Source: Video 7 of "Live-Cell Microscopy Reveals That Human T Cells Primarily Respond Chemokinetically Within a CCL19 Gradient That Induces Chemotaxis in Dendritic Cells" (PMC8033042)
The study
The authors use live-cell microscopy of an under-agar assay to film how human monocyte-derived dendritic cells (mDCs) and expanded polyclonal human T cells move in response to the CCR7 ligand CCL19, given either as a gradient or at a uniform concentration, with the two cell types alone or together.

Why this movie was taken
It is the co-culture in uniform CCL19, the counterpart of the co-culture in a gradient. CCL19 (100 ng/mL) was mixed into the agar before it set. mDCs (red) and T cells (green), labelled with Cytotrack dyes, were put together in a well punched in the agar and can move out beneath it; the well is not labelled in the frames. Yellow is not explained; it may be red and green overlap. Single panel, 10x objective. The methods give one image per minute; the printed clock runs from 0 H to 6 H, but the file has 300 frames, so the exact frame interval is unsure. Scale bar 100 µm.

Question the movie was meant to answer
How do mDCs and T cells move, and do they affect each other's movement, when CCL19 is the same everywhere?

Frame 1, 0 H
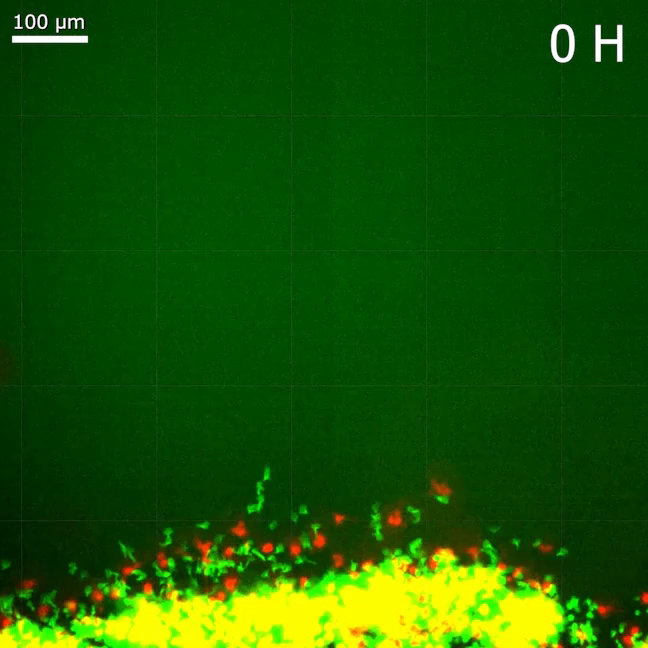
Two CCR7-bearing cell types share a thin space beneath agar: large mature dendritic cells (mDCs) and smaller T cells. In the body, CCR7 guides both through CCL19 and CCL21 into and within lymph nodes. Receptor signalling through Gαi polarises actin toward a leading edge while myosin contracts the rear, and cells squeezed between two surfaces can crawl this way with little adhesion. Here CCL19 starts equal everywhere, so it can raise motility but gives no initial direction. Any lasting outward bias would need another source, such as crowding, cell contact, or a local gradient made as cells internalise CCL19 with CCR7, as reported for dendritic cells elsewhere.

At the start, most cells are still packed in a dense bank, probably the well and its margin, where the two dyes overlap because cells are piled up or the signal is saturated. A mixed fringe already lies up to about 150 µm ahead, so some cells have probably got under the agar before filming began. Fringe mDCs are mostly compact, whereas many T cells are elongated or irregular, as polarised cells would be. Some T cells line up in short files, and one touches the foremost mDC, but a single frame cannot tell following from chance crowding. The agar beyond is essentially unoccupied.

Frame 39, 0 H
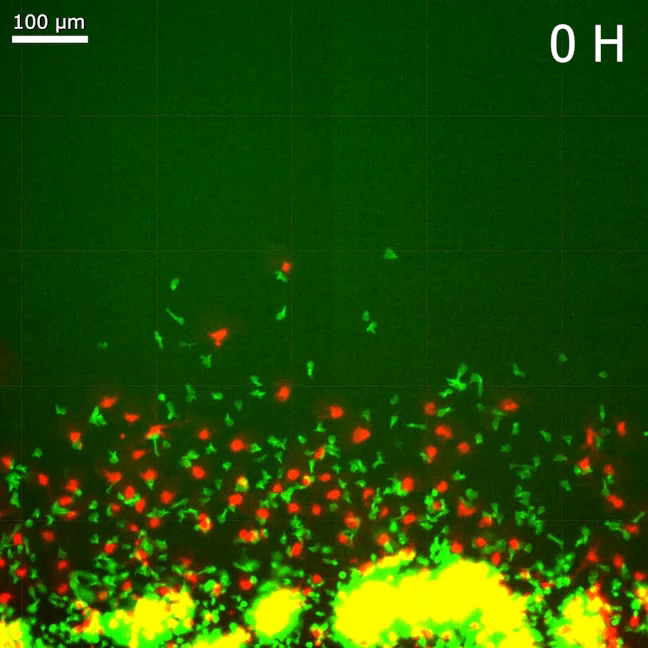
Both populations are leaving the crowded well and spreading under the agar: within the first clock hour, the mixed fringe extends to about 400 µm from the bank, which thins and breaks into clumps. The mDCs do this almost in step: every fringe mDC that can be followed through the interval moves outward, by about 140 µm on average and on nearly straight paths. Undirected crawlers that hold a heading for long stretches would stream out of a packed source like this, but mDCs depleting CCL19 where they are crowded, and so making a local gradient, would look the same.

The two cell types advance differently. T cells pulled ahead first, but their front then stopped gaining steadily, as expected if fast, irregular crawlers often turn; isolated T cells do change heading more than mDCs within a few minutes. The mDCs started slower, yet the leading pair kept heading outward, the first at roughly 10 µm per frame (about 9 µm/min by the clock), and it is now nearly level with the foremost T cells. T cells sit beside some mDCs, the leader included, but many travel alone, so guidance by contact remains unproven.

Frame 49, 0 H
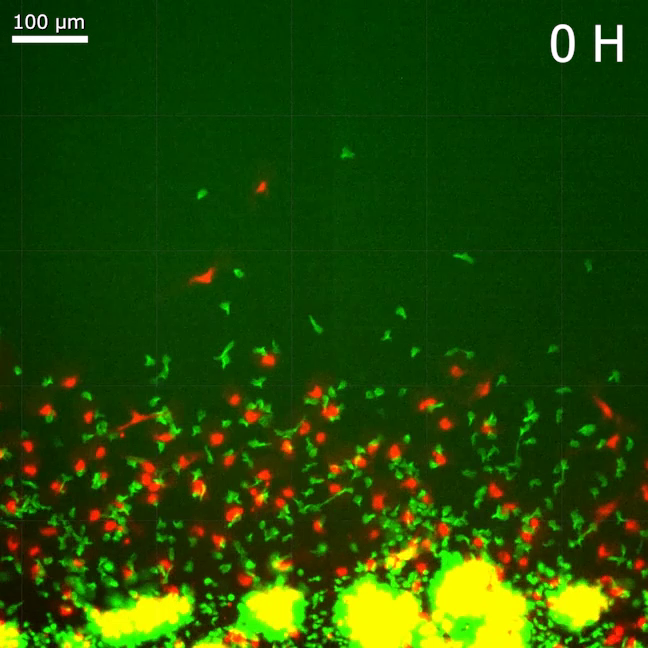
Outward spread continues, and turning sets the two cell types apart more than speed does. The foremost T cell regains the lead, ending about 145 µm farther out, but its path bends one way and then back. The leading mDC covers about 110 µm on a straighter course and the second about 80 µm. The T-cell front had therefore only paused earlier. At least one other T cell also crawls steadily outward, so persistence is not unique to mDCs.

The leading mDC no longer has a T cell beside it yet keeps its pace, so it does not need continuous contact. Deeper in the fringe, one mDC and an overlapping T cell advance about 45 µm together, a probable adhesion, though engulfed T-cell material could look similar. Another mDC stretches to roughly 80 µm and barely advances, perhaps because it is anchored at one end. Nearly all the other fringe mDCs also move outward, gaining about 30 µm on average, so the leaders differ in pace rather than in direction. Behind them, the largest clump splits as cells probably disperse.

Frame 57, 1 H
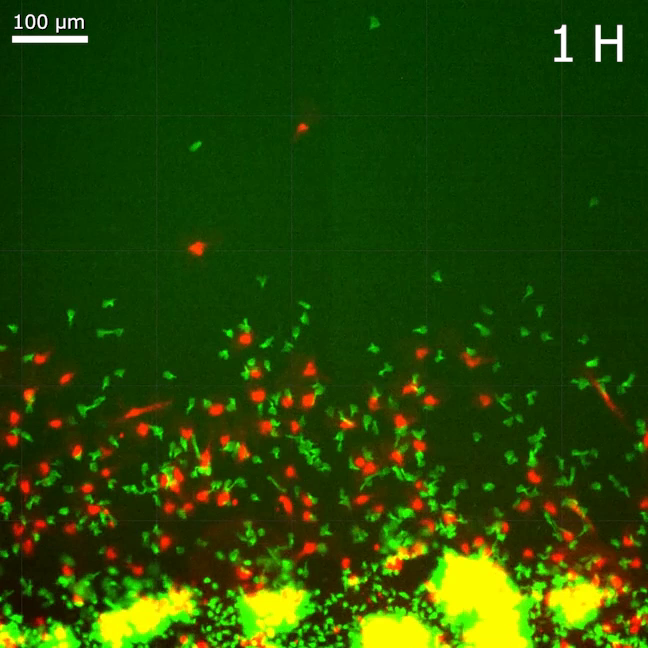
The mDCs keep a broad outward bias while T cells gain and lose direction one by one. About nine in ten fringe mDCs gain ground, by roughly 25 µm on average, those at the front of the fringe by about 25–45 µm. Persistent crawling out of the crowd, pressure from behind or CCL19 depletion could each produce this. The leading mDC covers about 95 µm on a slant, with no T cell beside it. The second mDC gains only about 40 µm and rounds up from a stretched form, so it has probably partly lost polarity. The foremost T cell runs about 175 µm outward, but another forward T cell swings sideways and back, and at least one appears to turn toward the fringe.

T cells touch the foremost fringe mDC and its neighbours only intermittently, so lasting adhesion is not needed. Two stretched mDCs barely move, probably held by their rear. T cells among the shrinking clumps look smaller than those under the agar, perhaps because they are not yet confined and flattened there.

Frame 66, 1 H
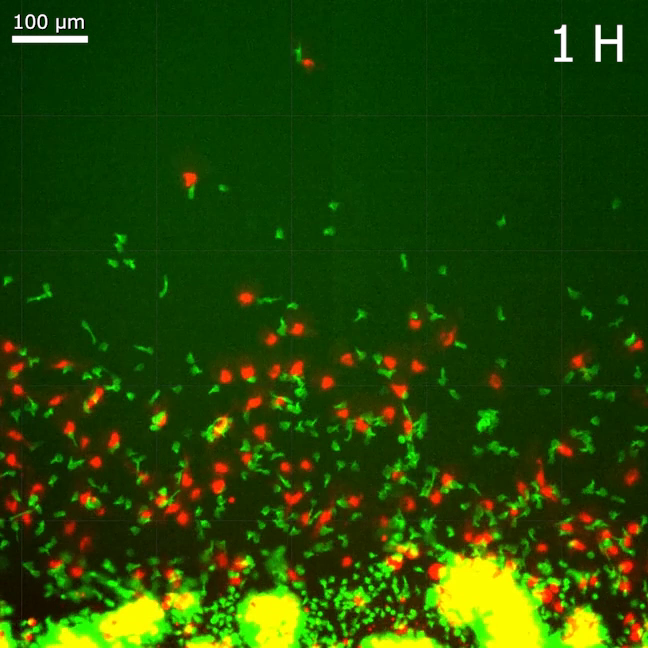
The sparse leading zone now favours T cell–mDC encounters, because T cells turn often while the leading mDCs hold their course. The foremost T cell crawls sideways, then doubles back to the leading mDC. Another T cell reverses from ahead of the second mDC, meets it, and now trails close behind as that mDC keeps advancing. In other work, mature DCs release T-cell attractants such as CCL17 and CCL19, so local attraction is possible, but two encounters could be chance. A local CCL19 sink around the mDCs would not by itself draw T cells in.

The leader covers about 85 µm and the second about 95 µm, so the second has recovered its pace and its rounding was only temporary. Its speed-up begins before contact, so the T cell did not trigger it.

Another T cell arcs outward and back. Fringe mDCs gain up to about 55 µm, and one stretched mDC shortens and advances, probably after its rear detached. Deeper in, several T cells crowd one mDC.

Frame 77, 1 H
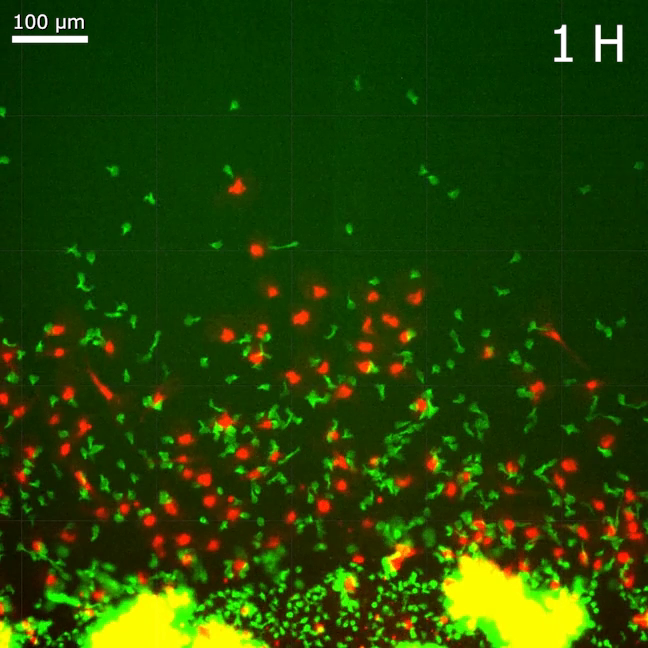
Outward persistence proves to be finite even in the leading mDCs. The first keeps crawling at about 10 µm per frame until it leaves the field, while its T-cell companion breaks away sideways and back, so that encounter was brief. The second mDC slows, swings sideways and curves about 35 µm back toward the fringe, so the course-holding noted earlier does not extend to it. A T cell trails it into the turn and another meets it at the turn; one remains at its rear. Contact might have deflected it, but spontaneous repolarisation would look the same. If it had made a CCL19 gradient, that was not enough to keep it going outward.

The next mDC advances steadily by about 60 µm, and the fringe front by about 50 µm. Deeper in, one mDC surrounded by T cells moves only about 10 µm; adhesion may hold it, or a stalled cell may simply gather T cells. Another advances while drawing out a long tail, probably because its rear is still anchored.

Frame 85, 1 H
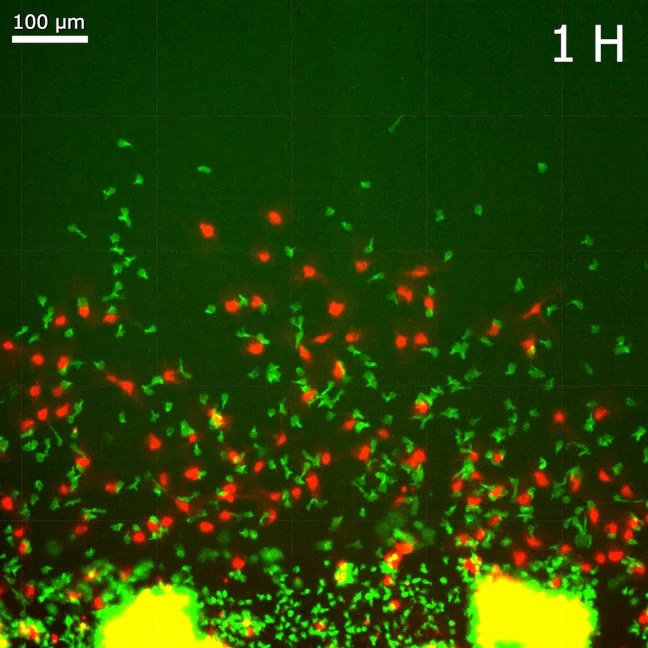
The outward bias of the mDC fringe persists, with one clear exception. The mDC that had turned back keeps crawling inward and sideways for about 70 µm and ends with no T cell beside it, so sustained contact is not needed for its reversed course. Another mDC passes it, gaining about 45 µm to become the foremost in view, and one close behind gains about 50 µm; a neighbour mainly moves sideways. About four in five mDCs gain ground, so a single cell's reversal does not mean that direction is lost across the fringe. Long-lived polarity after leaving a packed source, or a weak self-made CCL19 gradient, could tolerate such exceptions.

Two leading T cells crawl outward past the field edge while another turns back, so the T-cell front looks closer only because its leaders left. T cells also form a loose file on one flank and, deeper in, a transient cluster that loosens again. Neither has an mDC at its head or centre, so T-cell grouping may reflect crowding or T cell–T cell contact.

Two T-cell-decorated mDCs stay nearly fixed as their T-cell neighbours change, suggesting brief contacts. A stretched mDC retracts its long tail and advances about 40 µm, consistent with rear release.

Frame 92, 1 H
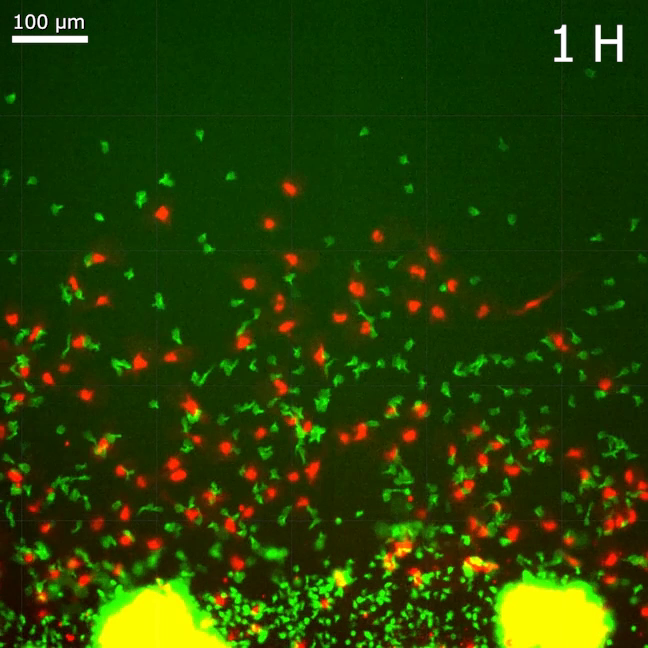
The front mDCs continue their shared outward bias: at least eight, spread across the leading zone, each advance about 30–50 µm, including two neighbours that keep their spacing throughout. Dispersal of persistent crawlers into emptier agar could produce this, and such parallel courses also fit a CCL19 gradient made by many mDCs internalising the ligand together. The movie does not show CCL19, so that remains a guess. The bias is not strict: the mDC that had turned back moves mainly sideways, but it has begun to swing outward again, so its reversal was a temporary loss of direction.

T cells remain more scattered. Their flank file bunches and then breaks up, with its members heading in different directions, so it was a transient grouping.

T-cell contact does not dictate mDC speed. One crowded mDC stays fixed after most of its T cells leave, while another crawls about 40 µm with T-cell signal still overlapping it. The long-tailed mDC on the other flank remains stretched and nearly still, probably anchored.

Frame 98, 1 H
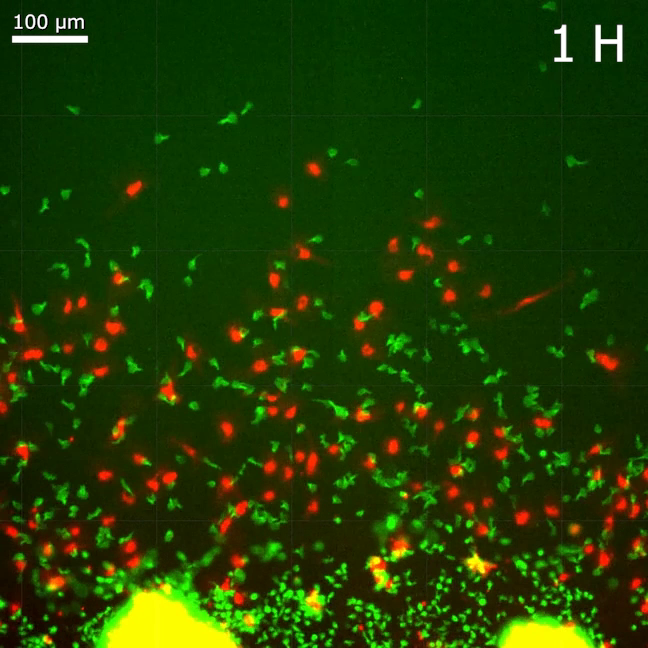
The outward bias of the mDC fringe weakens, although its leaders keep going. The two foremost mDCs cover about 35–40 µm, slanting to one side, while the leader on the other flank covers about 50 µm, slanting the opposite way. That flank leader is the mDC that had turned back earlier, so a reversed cell can regain an outward course. At least five mDCs behind them advance 25–45 µm, but about three in ten mDCs lose ground, and the average gain is only about 10 µm. One former front mDC drifts sideways and slightly back, and a flank mDC probably crosses about 70 µm sideways and inward with a T cell at its rear. Such fanning fits dispersal into open agar as well as a self-made CCL19 gradient, and any cue is weak enough to override. The three foremost cells have no attached T cell.

T cells again gather into clumps within the fringe that loosen within a few frames. None needs an mDC at its centre.

At the well margin, mDCs with overlapping T-cell signal bunch into an arc, then separate. One large clump recedes abruptly without a burst of emerging cells, so it probably slipped or collapsed rather than emptied by crawling.

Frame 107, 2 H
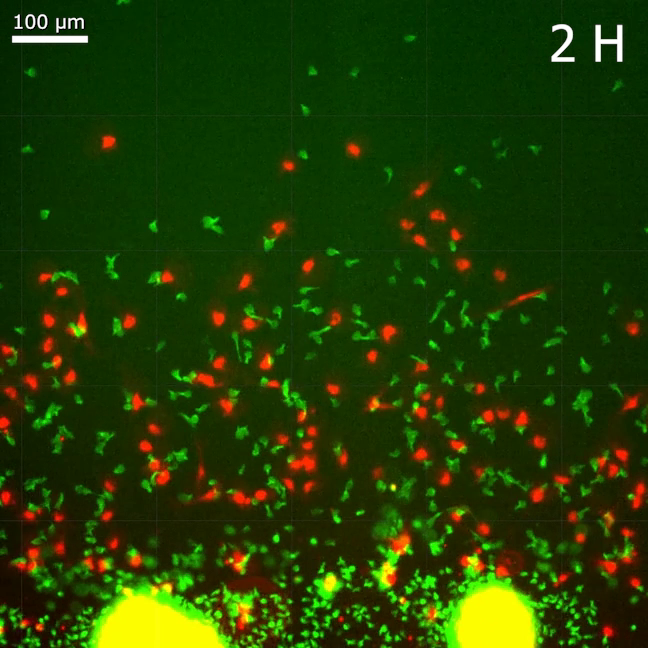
The outward bias of the mDC front strengthens, though the cells still fan out. The foremost mDC covers about 70 µm slanting toward one flank, while another leader covers about 60 µm slanting the opposite way. A group of seven mDCs between the centre and the other flank advances about 25–50 µm each, roughly keeping its order. With no T cell attached to most of them, the bias is probably intrinsic to mDCs, but dispersal and self-made CCL19 gradients remain hard to separate.

The bias fades deeper in the fringe: several mDCs draw into a loose cluster and gain little ground. T cells are not at its centre, so mDC–mDC contact or crowding may hold it. One T-cell-contacted mDC moves about 65 µm almost purely sideways, whereas a flank mDC advances about 55 µm and ends without its T cell. T-cell clumps again break up and re-form elsewhere.

At the well margin, one dense clump shifts as a whole, probably passively.

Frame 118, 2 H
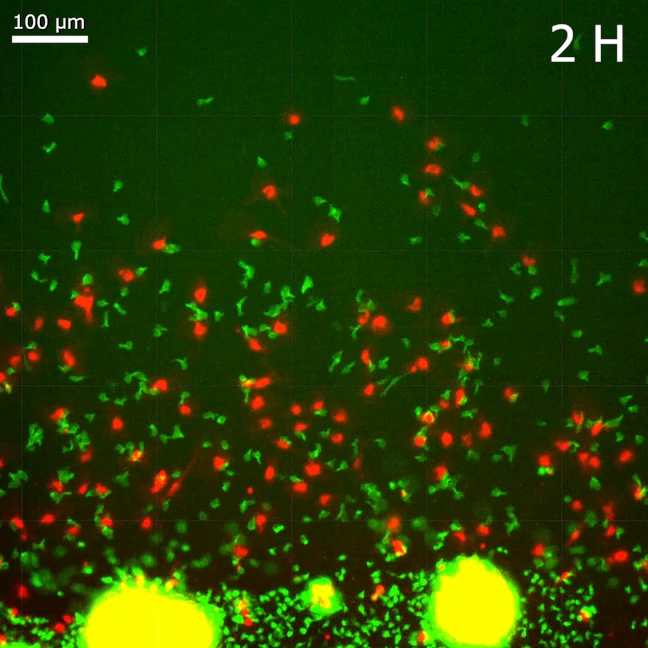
The leading mDCs still crawl outward and now pull away from the fringe. The foremost covers about 80 µm on a nearly straight course, its nearest rivals about 60–75 µm, one of them slanting strongly sideways. The group of seven stays loosely together and gains about 20–65 µm, leaving sparse agar behind it. Crawling with CCL19 depletion can concentrate a moving front in this way, but early-emerging, persistent cells would do the same.

T-cell contact still does not set pace: one leader advances about 50 µm and sheds the T cell at its rear, while a stretched, T-cell-contacted flank mDC gains only about 25 µm. The T cells remain scattered, with no shared front.

Deeper in, the mDC cluster loosens into separate cells, and a file of mDCs forms and breaks up, so these groupings are transient and probably due to crowding. Near the well, two small mixed clumps merge, probably through drift followed by adhesion, as the cells there are unlikely to be tightly confined.

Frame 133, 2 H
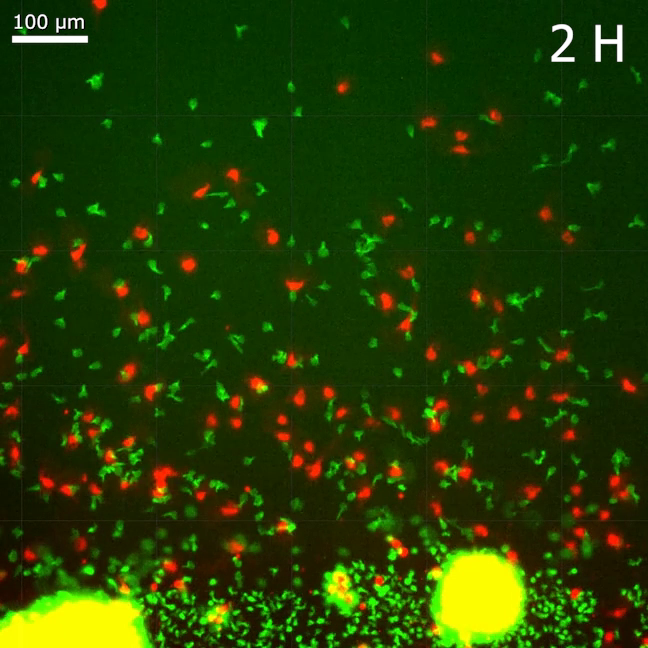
The mDC front still gains ground, but its members slant apart and the rest of the fringe has largely lost a common heading. The foremost mDC crawls about 100 µm nearly straight outward to the field edge and another leader about 90 µm, and three neighbours in the front group gain about 60–80 µm; in all, eleven of the twelve foremost move outward, by about 50 µm on average. A third leader, however, slants strongly sideways, a central mDC moves about 70 µm almost purely sideways, and one from the front group probably turns back inward by about 50 µm. Behind them, a third of mDCs lose ground. A fringe mDC meanwhile crosses about 110 µm outward and sideways, so the sparse zone behind the front is refilling and gives only weak evidence for a self-concentrating CCL19 front.

T cells stay dispersed; some bunch briefly in the leading zone without an mDC among them. Deeper in, a stretched mDC withdraws its long outward-pointing process and gathers with neighbouring mDCs into a compact group, with T-cell signal now at its edge. mDC–mDC adhesion probably holds them, since the T cells arrive late. At the well, the large clump slides sideways, probably passively.

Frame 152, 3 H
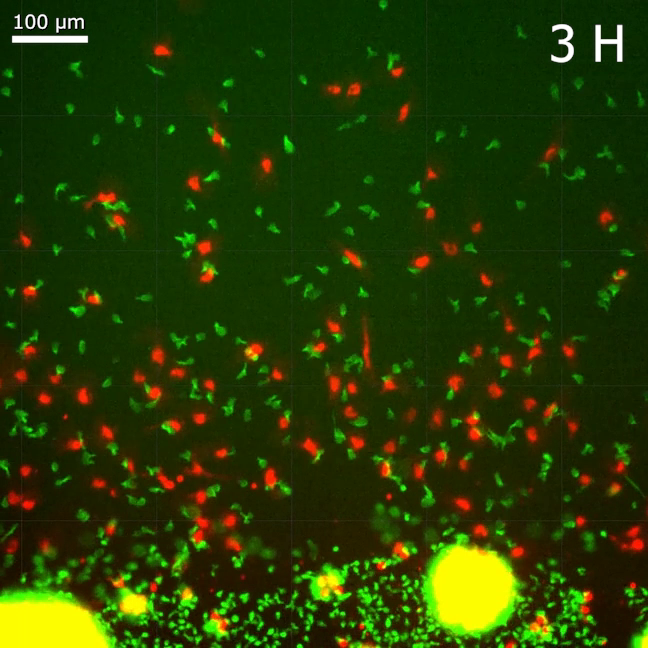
The leading mDCs are now keeping up their motility while losing a common heading, as expected if CCL19 sustains crawling but steers weakly. Two neighbours still travel outward on a slant, by about 120 and 90 µm, but another goes about 110 µm mainly sideways until it nears an almost stationary mDC. A fourth moves about 90 µm sideways and inward, and an mDC that enters from beyond the far edge of the field crawls about 45 µm back toward the fringe. Any self-made CCL19 gradient therefore does not hold these cells on an outward course.

T cells remain scattered. One T-cell-bearing mDC advances about 45 µm and then stalls with the signal still attached, so contact alone explains neither phase.

The compact mDC group comes apart, so the adhesion I proposed was brief at most. Another mDC stretches to about 80 µm and stays put, probably rear-anchored. At the well, a small clump separates from the large one, probably passively.

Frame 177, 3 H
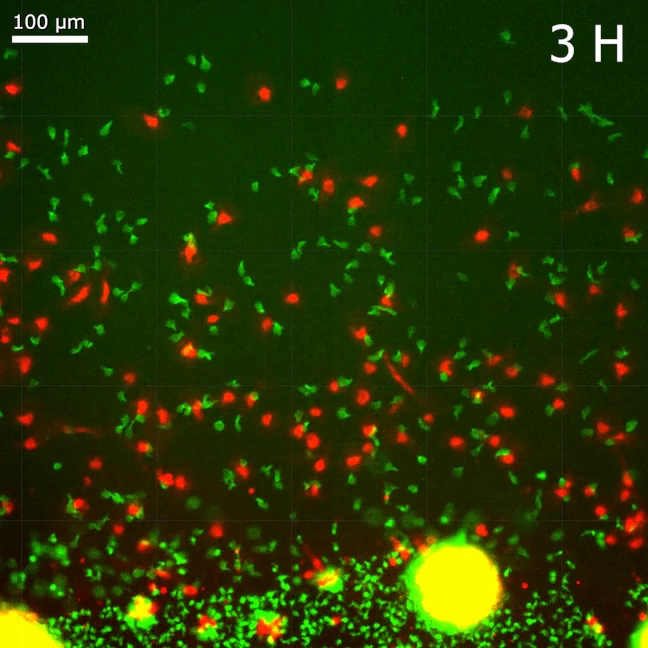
The leading mDCs now lose their outward bias: they keep crawling but turn sideways or back, as expected when CCL19 sustains motility without a stable direction. The foremost mDC crawls roughly 200 µm almost along the front to one flank, one forward mDC ends about 75 µm inward, and another goes about 100 µm inward and sideways, while one heads sideways and outward by about 70 µm and another almost stops. Several end loosely grouped in the open zone behind them, mostly without T cells among them. The mDCs farther back differ: about seven in ten still gain ground, by roughly 30 µm on average. Leaders meeting few neighbours turn freely while cells behind continue to drain from the crowd, which fits dispersal; an outward cue strongest at the front would predict the opposite.

T cells stay scattered. One T-cell-bearing mDC travels about 85 µm sideways, much of it early, and has already slowed before several T cells gather around it. It stays slow after most leave, so their arrival probably did not stop it.

The long-stretched mDC slides roughly 50 µm and swings its axis, so it is not firmly anchored. Another mDC draws out into a thin strand that lasts. At the well, one large clump slides out of view without an outward burst of cells, while the other keeps its place.

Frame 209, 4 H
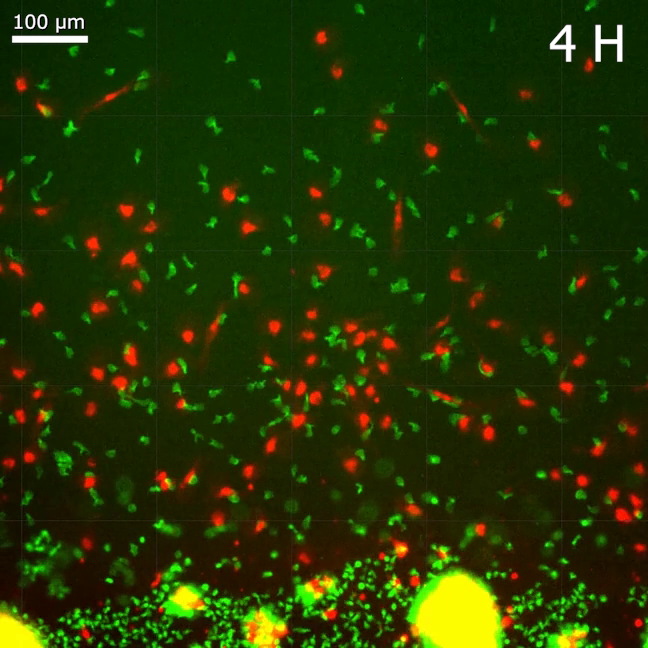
Direction in the leading mDCs stays unstable. The foremost mDC crawls about 115 µm outward to the field edge, then probably curves back in. Another slants outward by roughly 105 µm, ending with a T cell at its rear, while a third barely moves for most of the interval. Farther back, most mDCs still gain ground, so the fringe keeps feeding the open zone even as its leaders wander.

A newer change is in shape: three compact forward mDCs draw out into thin spindles about 80–100 µm long. Two then stay nearly in place and one creeps outward. Leading-edge extension without rear release, through strong adhesion or weak contractility, would produce this. T cells lie beside all three at the end, but long cells also offer more surface for chance contacts.

The stretched fringe mDC lingers, then shortens and slides, about 65 µm in all, before lengthening again, so stretching can be reversible.

Central fringe mDCs mingle with T cells farther out, leaving sparser agar behind. At the well, one small clump jumps sideways, probably passively.

